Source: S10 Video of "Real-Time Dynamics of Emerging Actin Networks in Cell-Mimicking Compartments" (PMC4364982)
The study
The authors confine purified rabbit skeletal muscle actin (3 µM) in flat, cell-sized microfluidic chambers (0.5 µm high), with no cells present. Each chamber exchanges molecules with a controlling channel only by diffusion through a narrow connecting channel. Bundling agents (Mg2+ ions, PEG polymer or filamin) are added to the channel and later withdrawn, and the actin is filmed.

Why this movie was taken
It is the withdrawal step for Mg2+ with short filaments. Gelsolin, which severs and caps actin, limits filament length to about 1 µm, and bundling was induced with 50 mM Mg2+. The channel solution is then changed back to the same actin solution without the added Mg2+ (the buffer itself contains 2 mM MgCl2). Time-lapse epifluorescence, 100x objective; greyscale signal is Atto488-actin (actin:Atto488-actin 10:1), brighter where more actin is gathered. Single panel, one circular chamber. Playback is 180x real time; the frame interval is not given and no clock is printed. Scale bar 2 µm.

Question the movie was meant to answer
What happens, if anything, to the short-filament actin bundles once the added Mg2+ is withdrawn, how fast, and do all bundles behave alike?

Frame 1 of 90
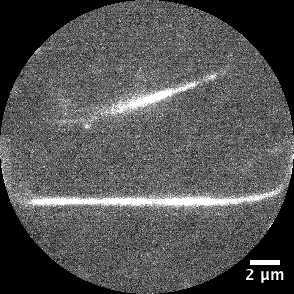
Actin filaments are stiff, strongly negatively charged polymers that normally repel one another. At 50 mM, Mg2+ condenses along them and, probably by correlating between neighbouring surfaces, turns that repulsion into a weak side-by-side attraction. No protein crosslinker is present, so the ions alone hold the bundles together. Gelsolin keeps filaments to about 1 µm, yet one bundle here runs about 17 µm, nearly across the roughly 20 µm chamber, and a second spans about 10 µm. Each must therefore be a staggered stack of many short, overlapping filaments, held along its length only by lateral contacts.

The system is still in its bundled state. Atto488-actin is concentrated in these two bundles over a dim, even background, which probably includes monomers and unbundled filaments. The longer bundle is fairly uniform and curves where it meets the chamber wall. The shorter is thickest midway and tapers to faint, frayed ends, as expected if fewer filaments overlap there; it may already be loosening, but one frame cannot show that.

Withdrawing Mg2+ by diffusion, down to the buffer's 2 mM, tests whether this attraction is reversible. If it is, filaments should slide or diffuse apart, perhaps sooner in the thinner bundle, and spread through the chamber.

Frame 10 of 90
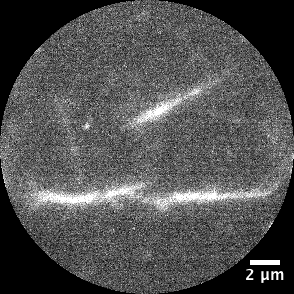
The bundles are losing cohesion, probably because Mg2+ leaving the chamber weakens the lateral attraction. The thinner bundle sheds first: its faint tail parts from it in frame 4, and a free, bending strand of about 5 µm, probably that tail, lies across the nearby dot in frames 6–7. The dot has not moved, so it is probably surface-stuck actin.

The long bundle stays nearly straight until about frame 4. From frame 5 it kinks and splays, and its apparent width grows by roughly half, though motion adds to that. A weak joint opens near mid-chamber in the same frame, with the arms offset and dimmer actin between them. It widens in frame 7, partly closes in frame 8 and opens again by now. A bundle of 1 µm filaments probably comes apart this way where overlap is poorest: filaments slip past one another and briefly re-engage, with no need for severing.

The shorter bundle bends, swings to the opposite tilt and straightens again, probably thermally, because weakly coupled filaments bend more easily than a tight stack. Both cores persist, so the thinner bundle leads by a frame or two only.

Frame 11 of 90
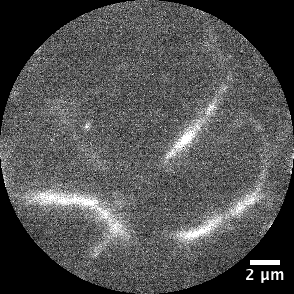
The long bundle has now come fully apart, so its two arms are independent fragments. With no tether at mid-chamber, their inner ends swing toward the same side and lie about 3 µm apart, leaving no visible actin bridge. The break follows the poorly overlapped region noted earlier, as expected if filaments slid out of lateral contact.

The left fragment now bends by roughly 45° over a micrometre or two, probably at another weakly overlapped site. A side strand about 2 µm long splays near its free end. This is longer than a typical single filament here, so it is probably a small group peeling off together. The right fragment curves, with a faint tail along the wall.

The shorter bundle stays coherent but moves about 2.5 µm and turns steeper. Thermal motion probably explains this, though weak flow is possible; the immobile dot argues against stage drift. All three cores remain bright, so here fragmentation precedes complete dissolution.

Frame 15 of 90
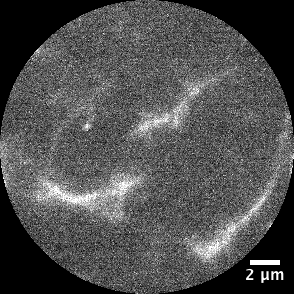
The bundles are softening and loosening along their length, as expected if falling Mg2+ lets neighbouring filaments slip sideways and lengthwise. The shorter bundle shows it best: its compact bright core bends, dims, and by now is a zigzag of two offset segments joined by a kink, with a thin tail. It is no shorter than before, so its filaments are probably sliding along one another as well as leaving. It may break as the long bundle did. The stuck dot keeps roughly its brightness, which argues against bleaching as the main cause of dimming.

The left fragment's bend straightens out, then the fragment bows the opposite way, so the earlier bend was probably a reversible flexure rather than a lasting weak site. Its side strand swings freely but stays attached. The right fragment's inner end splays and hooks repeatedly, while its thin outer part lies along the wall, which probably limits its bending.

The bundle edges look fuzzier, though motion during exposure could contribute. None of the three has dissolved.

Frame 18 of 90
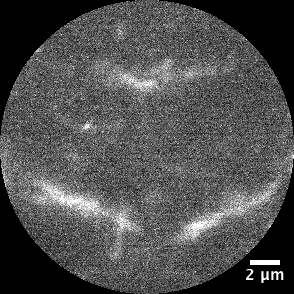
Weakening lateral attraction now appears to be pulling the shorter bundle apart. Its zigzag straightens in frame 16 and returns in frame 17, so that kink is a reversible flexure. By now the bundle has moved toward the far wall and resolves into a brighter, bent segment with a splayed spur and a dimmer segment beside it, joined by little visible actin. Its filaments have probably slipped out of overlap there, although a faint bridge could be lost in the noise.

The right fragment lifts much of its length off the wall and straightens, so the wall was guiding it rather than holding it firmly. Its faint outer tail fades, but its bright part keeps a length of about 8 µm, so its well-overlapped core is holding; the tail's filaments may have left, or merely be blurred or out of focus. The left fragment keeps its forked end, with the side strand still swinging.

The facing ends of these two fragments come within about 2.5 µm without rejoining. Both keep bright cores, so loosening is uneven between bundles.

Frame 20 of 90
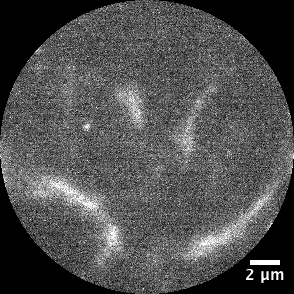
The shorter bundle now breaks in two, with falling Mg2+ probably leaving too little attraction to hold its poorly overlapped middle. In frame 19 its segments still form one continuous bent structure, so frame 18 caught a weak joint, not a completed break. By frame 20 the pieces, about 3 and 6 µm long, lie nearly 3 µm apart and have rotated independently, with no visible actin between them. Both are dim and fuzzy, consistent with continued filament loss. The stuck dot remains in place.

The left long-bundle fragment bends toward the wall and its fork closes to a single hooked end; the side strand has probably swung into line, though one branch may have detached. The right fragment settles back along the wall. A faint, kinked strand extends from its outer end in frame 19, so the tail fading noted earlier may have been partly defocus or motion rather than loss.

Both long-bundle fragments still outshine the new pieces, so thicker cores seem to outlast thinner ones.

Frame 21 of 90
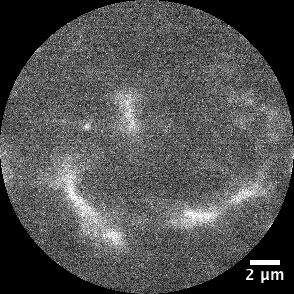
The thinner, looser actin is now dispersing while the thicker cores hold, as expected if falling Mg2+ leaves too little attraction wherever few filaments overlap. The 6 µm piece of the shorter bundle is gone from mid-chamber. A diffuse, curved haze of actin now lies about 4 µm away, near the wall. It is probably that piece drifting and falling apart, though it could be loosened actin from the right fragment's outer tail, and one frame interval is too long to trace it. The 3 µm piece has barely moved but looks broader and fuzzier, so its filaments are probably spreading apart sideways.

The right fragment lifts off the wall and thins at one point, leaving two bright segments joined by a faint neck. This resembles the weak joint that preceded the shorter bundle's break, but earlier kinks healed, so it may not separate. The left fragment's hook straightens, and its outer end frays into faint strands, while its core remains bright.

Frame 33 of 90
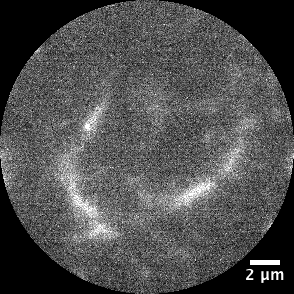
Residual attraction still holds some actin together while loosely overlapped material disperses. The 3 µm piece bends and frays in frame 22, then by frame 23 has apparently moved about 2 µm onto the stuck dot. One end stays there through frame 33, so the dot probably captured it. Pinned, it keeps its orientation and looks narrow and compact, so the broadening just before was probably partly motion blur or reversible fraying.

The right fragment's thin neck stays continuous as the fragment swings to and from the wall, so filaments still bridge that weak site. By frame 33 the fragment lies well inside the chamber, its outer half dim and fuzzy beside a brighter core. The left fragment kinks sharply in frames 25–28, straightens in frame 29, then splays at its inner end.

From about frame 28, faint actin links the left fragment to the captured piece and stays there through frame 33, so renewed overlap is likelier than chance alignment. The haze near the far wall thins into shifting wisps, probably small groups of filaments diffusing away.

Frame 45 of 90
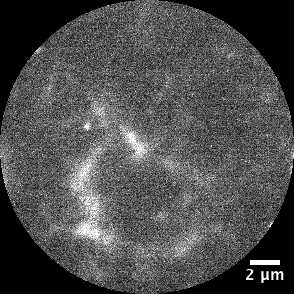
Remaining attraction is now too weak to keep most of the right fragment bundled, while the left one, with more filaments in overlap, stays connected. The right fragment's dim outer half frays into loose strands by frame 35, and its compact core shortens from about 4 µm to 2–3 µm by frame 41. Filaments probably detach fastest beyond the weak neck. In frames 37–38 faint actin bridges this core and the left fragment's inner end, then is lost, so the contact was short.

The captured piece lies about 1 µm off the stuck dot in frame 34, returns in the next frames, and afterwards alternates between touching the dot and lying just beside it. It never moves away, so it is probably tethered there, or repeatedly re-caught, and it still lines up with the left fragment's upper end.

The right core passes close to the left fragment in frame 43, moves nearly 4 µm to mid-chamber in frame 44, and is probably the compact piece about 2 µm farther on in frame 45. By then the left fragment is broader, fuzzier and kinked, suggesting looser packing, and a dim arc near the wall is probably shed actin. Dispersal remains uneven and incomplete.

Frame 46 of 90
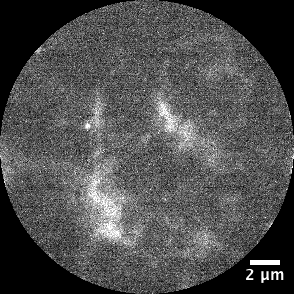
Even the best-overlapped actin is now loosening, probably because the remaining attraction lets filaments slide and spread sideways without releasing them all at once. The left fragment shifts about 1 µm inward and its lower half broadens to nearly 2 µm, while its upper part thins to a faint trail reaching the captured piece, which still sits beside the stuck dot. Motion during exposure could add some of this width, but a similar fuzziness was already present in frame 45.

The right core moves about 3 µm away from the left fragment. It keeps a compact 2 µm core, followed by a fuzzier offset segment and a faint tail, about 6 µm in all. A faint tail also trailed it in frame 45, so this is probably the core with its loosened outer part.

The dimmer piece near the wall spreads into a haze, consistent with dispersing filaments. Tight and loose packing therefore still coexist.

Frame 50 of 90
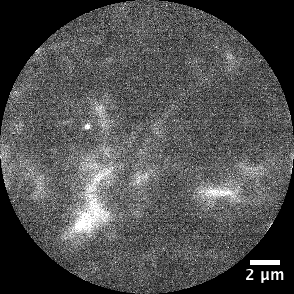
Filaments continue to leave the loosely packed regions, while residual attraction still holds two dense cores together. The right core first trails faint strands splaying from one end. It then moves nearly 4 µm in one interval, leaving two dim strands 3–4 µm long behind it, and ends as a nearly bare rod of 2–3 µm. Its outer filaments have probably come off in small groups, and the shorter, less encumbered core diffuses readily. In frame 49 it lies nearer the left fragment, with a thin bridge of actin joining the two; by frame 50 it has moved away and the bridge is gone. The reversal favours thermal motion over steady flow, and the contact, if it is more than projection, is short-lived.

The left fragment's lower half forks, blurs, then swings toward the wall as a bright, compact wedge below a thin, curved neck. The broadening in frame 46 was therefore at least partly reversible or motion blur, although the wedge may also be filaments folded over one another. Its upper strand, with the captured piece, stays on or within about a micrometre of the stuck dot, but is now joined to the fragment by little visible actin. Dim pieces and haze elsewhere suggest dispersal is continuing.

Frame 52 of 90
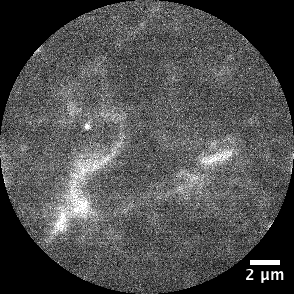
Residual attraction still keeps the left fragment in one flexible chain while its filaments slip into looser, offset groups. By frame 52 its upper arm forms a thin, continuous curve that hooks toward the stuck dot, about 11–12 µm along the whole contour. The upper strand that seemed nearly detached in frame 50 was therefore probably still bridged by a few filaments, or has regained overlap.

The compact wedge swings away from the wall in frame 51, then resolves into a rod about 2 µm long and a second bright patch 1.5–2 µm to its side. This favours two overlying filament groups over one tight core. The joint between them looks weak, but earlier kinks healed.

The right core pivots by nearly a right angle almost in place, then turns back and shifts about 2 µm, as expected for thermal motion. It stays 2–2.5 µm long, so its tightest packing is holding, while faint actin flanks and trails it, probably filaments peeling off or lingering nearby.

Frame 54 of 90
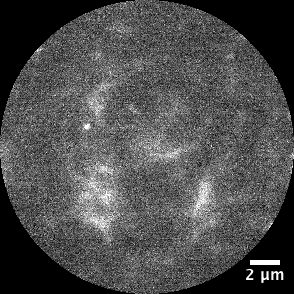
Filaments in the left fragment now spread apart sideways as well as slipping lengthwise, probably because the remaining attraction can no longer hold even this well-overlapped stack. In frame 53 its chain opens into a broad, roughly triangular mass with two upper arms and a narrow tail. By frame 54 it is a patchy cloud about 3 µm wide and 5 µm long, with no bright core. The stuck dot stays sharp, so defocus is unlikely; motion blur may add width, and earlier broadening partly reversed, so recompaction is still possible.

A faint curved strand with surrounding haze now lies mid-chamber, over 2 µm from the cloud. It is probably the fragment's upper arm, which reached that way in frame 53 and has since lost its bridge, though it could be actin shed by the right core.

The right core turns steeper and moves about 3 µm. It keeps its length of about 2.5 µm but looks wider and dimmer, with a loose, offset tail, so its packing may also be loosening.

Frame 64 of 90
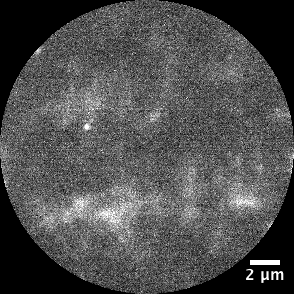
Residual attraction still gathers the left fragment's filaments, but no longer packs them tightly. Its cloud draws into a bright V by frame 56 and a continuous band about 6 µm long in frames 58–59, so the coreless spreading in frame 54 was at least partly reversible, or blur. It opens again in frame 60, tightens in frame 61, and separates into two main patches in frame 63. It is now a chain of fuzzy patches over about 7 µm, probably filament groups sliding within a loose, still connected cluster.

The right core wanders several micrometres and rotates, with no steady direction. Its length fluctuates: strands draw it out to 4 µm or more in frames 58 and 63, with a bent arm in frame 61, and between these it is a compact rod of 2–3 µm. Loose filaments therefore slide along it or trail from it while a small core holds, and separate faint actin nearby was probably shed.

Actin also stays beside the stuck dot throughout, usually as a strand 2–3 µm long pointing in the direction the captured piece took. It is probably the loosened remainder of that piece, tethered there.

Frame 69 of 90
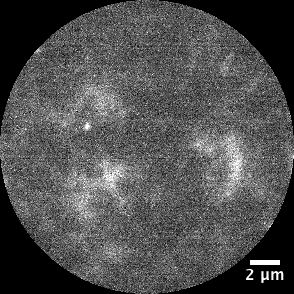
Even the right core, the tightest packing left, now appears to loosen, probably because too little attraction remains to stop filaments sliding lengthwise as well as peeling away. It stays a compact rod of about 2 µm through frame 66, lengthens to 3–4 µm in frame 67 and becomes fuzzy with splayed ends in frame 68. By frame 69 the likeliest descendant is a curved band over 4 µm long, with a separate patch about 2 µm from its upper part. The 4 µm jump leaves identity uncertain: the band could include the loose haze drifting nearby in frames 65–66, and motion may blur it. The stuck dot stays sharp, which argues against defocus.

The left cluster alternates between two patches and, in frame 68, one dense wedge, then spreads again. Its filament groups therefore still associate, but do not lock back into a bundle. The actin beside the stuck dot narrows to a strand in frames 67–68 and broadens to a haze in frame 69, without leaving: tethered filaments also loosen and regather.

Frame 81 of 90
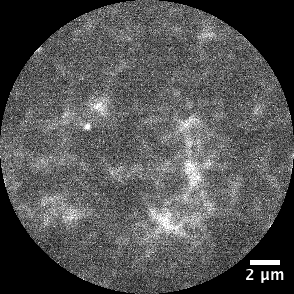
Weakly held filament groups now separate and disperse through the chamber, probably because too little attraction remains to keep them packed. The actin signal between the clusters rises through this interval while the stuck dot keeps its brightness, as expected if filaments leave the clusters for the surrounding solution; exchange with the channel could add to it.

The left cluster is still one mass about 4–5 µm long in frame 75, with a beaded strand toward the right core. From frame 76 it breaks into patches, which lie end to end again in frame 78. One patch 3–4 µm long then drifts toward mid-chamber, moving less than 2 µm per interval, while a dimmer patch stays behind, so the cluster has probably split.

The right core, if followed correctly, is a compact 2 µm mass again by frame 71, so the loosening in frame 69 was partly reversible or blur. It keeps 2–3.5 µm through frame 80 while strands come and go around it. By frame 81 it lies in a patchy chain 6–7 µm long, with faint actin toward the drifting patch, which could be brief overlap or chance alignment.

No stable straight bundle re-forms, and loose actin still lingers beside the stuck dot.

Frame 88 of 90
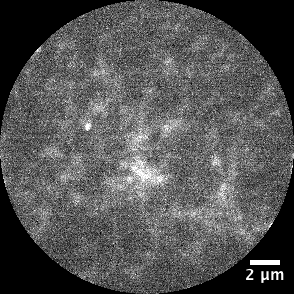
Filament groups still meet and part, probably because the remaining attraction gives only weak, short-lived overlaps. In frame 82 the patchy chain and the drifting patch form one branched mass; the chamber is only 0.5 µm deep, so contact is likely, though crossing in projection is possible. By frame 83 a strand lies apart, and by frame 85 there are two masses: a rod about 4 µm long and a broad, loose cloud. After this exchange, actin from the left and right fragments can no longer be told apart.

The cloud thins in frame 86, gathers again in frame 87 and breaks into wisps and small patches, so its filaments neither re-bundle nor leave at once. The rod stays denser and thickens to a wedge in frame 87, when a separate band about 3 µm long lies near the stuck dot. In frame 88 a ragged, dimmer patch occupies mid-chamber, more than 2 µm from both. The wedge is the likelier parent, but the two may have merged. Motion blur may dim it; the stuck dot stays bright, with loose actin still beside it.

The total area of dense actin has scarcely changed since about frame 61, so dissolution is slow and incomplete.

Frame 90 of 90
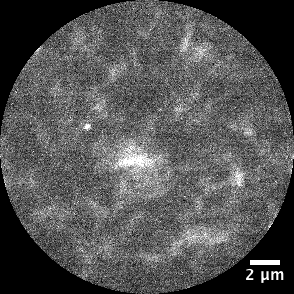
Residual attraction still holds one dense remnant together while weakly bound filaments spread around it. The ragged patch seen in frame 88, if followed correctly, turns and shifts less than 2 µm in frame 89 and resolves into a bright rod nearly 4 µm long. In frame 90 its bright core is about 3 µm long, within a haze 3–4 µm wide that is probably loosened filaments fluctuating around it. Its dimming in frame 88 was therefore at least partly blur or reversible loosening. Elsewhere, short strands, a faint 4 µm band and wisps change arrangement every frame, as expected for small, mobile filament groups, and loose actin remains beside the stuck dot.

Over the movie, withdrawing Mg2+ partly undoes bundling: the area of dense actin falls by about half, mostly before frame 61, and then levels off while the signal between clusters rises. Poorly overlapped regions part first, and the freely moving parts of the thinner bundle disperse before the thicker one's remnants. The original bundles do not re-form. Without a frame interval, the rate cannot be given in minutes. Whether this last core dissolves remains open.

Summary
Gelsolin-limited actin filaments of about 1 µm form much longer bundles by staggered overlap, and with no crosslinking protein, Mg2+ probably supplies the lateral attraction. Diffusion of added Mg2+ out of the chamber should weaken it. Times are frame numbers, because the interval is unknown.

In frame 1, two bundles span about 17 and 10 µm. The shorter one loses its tail in frame 4. From frame 5 the long bundle kinks, splays and opens at a weak joint, and by frame 11 it is in two fragments. The shorter bundle bends, dims and breaks by frame 20; one piece disperses, and the other reaches a stuck dot by frame 23, where loose actin stays to the end. The two larger fragments shed strands, touch, fold and partly recompact. The left becomes a loose cluster, while the right shrinks to a core of 2–3 µm by frame 41. After their apparent remnants meet in frame 82, their identities are lost. By frame 90, haze and mobile wisps surround one dense remnant of about 3 µm.

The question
The movie answers partly. Bundles respond to withdrawal: they lose stiffness, fragment and partly disperse, with no long straight bundle re-forming. The area of dense actin falls by about half, mostly before frame 61, then levels off while the signal between clusters rises. The stuck dot does not fade, so bleaching does not explain this. Breakage looks like filaments slipping out of overlap, though individual filaments are not resolved.

They do not behave alike. The thinner bundle sheds actin slightly first and its free piece disperses early; the thick bundle's remnants last longest. With two bundles, a thickness rule is tentative.

The order of events is clear, but rate in minutes, local Mg2+ and the endpoint are not. This movie has no unwithdrawn control; in the study's companion video of Mg2+ cluster formation, bundles stay straight once formed while Mg2+ is present.

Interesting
1. Softening precedes dispersal. Kinks straighten and weak joints partly close (frames 5–9, 11–18, 54–59), suggesting that filaments slide while still attracted. Confidence is moderate, since motion blur can mimic loosening. Sparse two-colour labelling with faster exposures would test for sliding.

2. Free contacts are brief, a tethered one lasts. The large masses bridge and part (frames 37–38, 49, 82–85), whereas actin stays beside the stuck dot, mostly in one direction, from frame 23 to 90. Residual attraction could explain the first and surface attachment the second. Confidence is moderate for what happens, low for its causes: masses may overlap in projection. Contact lifetimes could be measured at fixed Mg2+ levels and on passivated surfaces.

3. Dense actin persists after frame 61. Small ions should cross a 20 µm chamber in seconds or less, so the delay may reflect slow exchange through the connecting channel, slow escape from many overlaps, or weak attraction at the remaining 2 mM Mg2+. In another system, pillar-anchored actin bundled at 2–12 mM Mg2+, and most bundles stayed stiff 3 hours after chelation, possibly through trapped ions [PMC4556452]. Free short filaments here separate more readily, though not completely. Confidence is low. A Mg2+ indicator, longer recording and chelation would separate these.

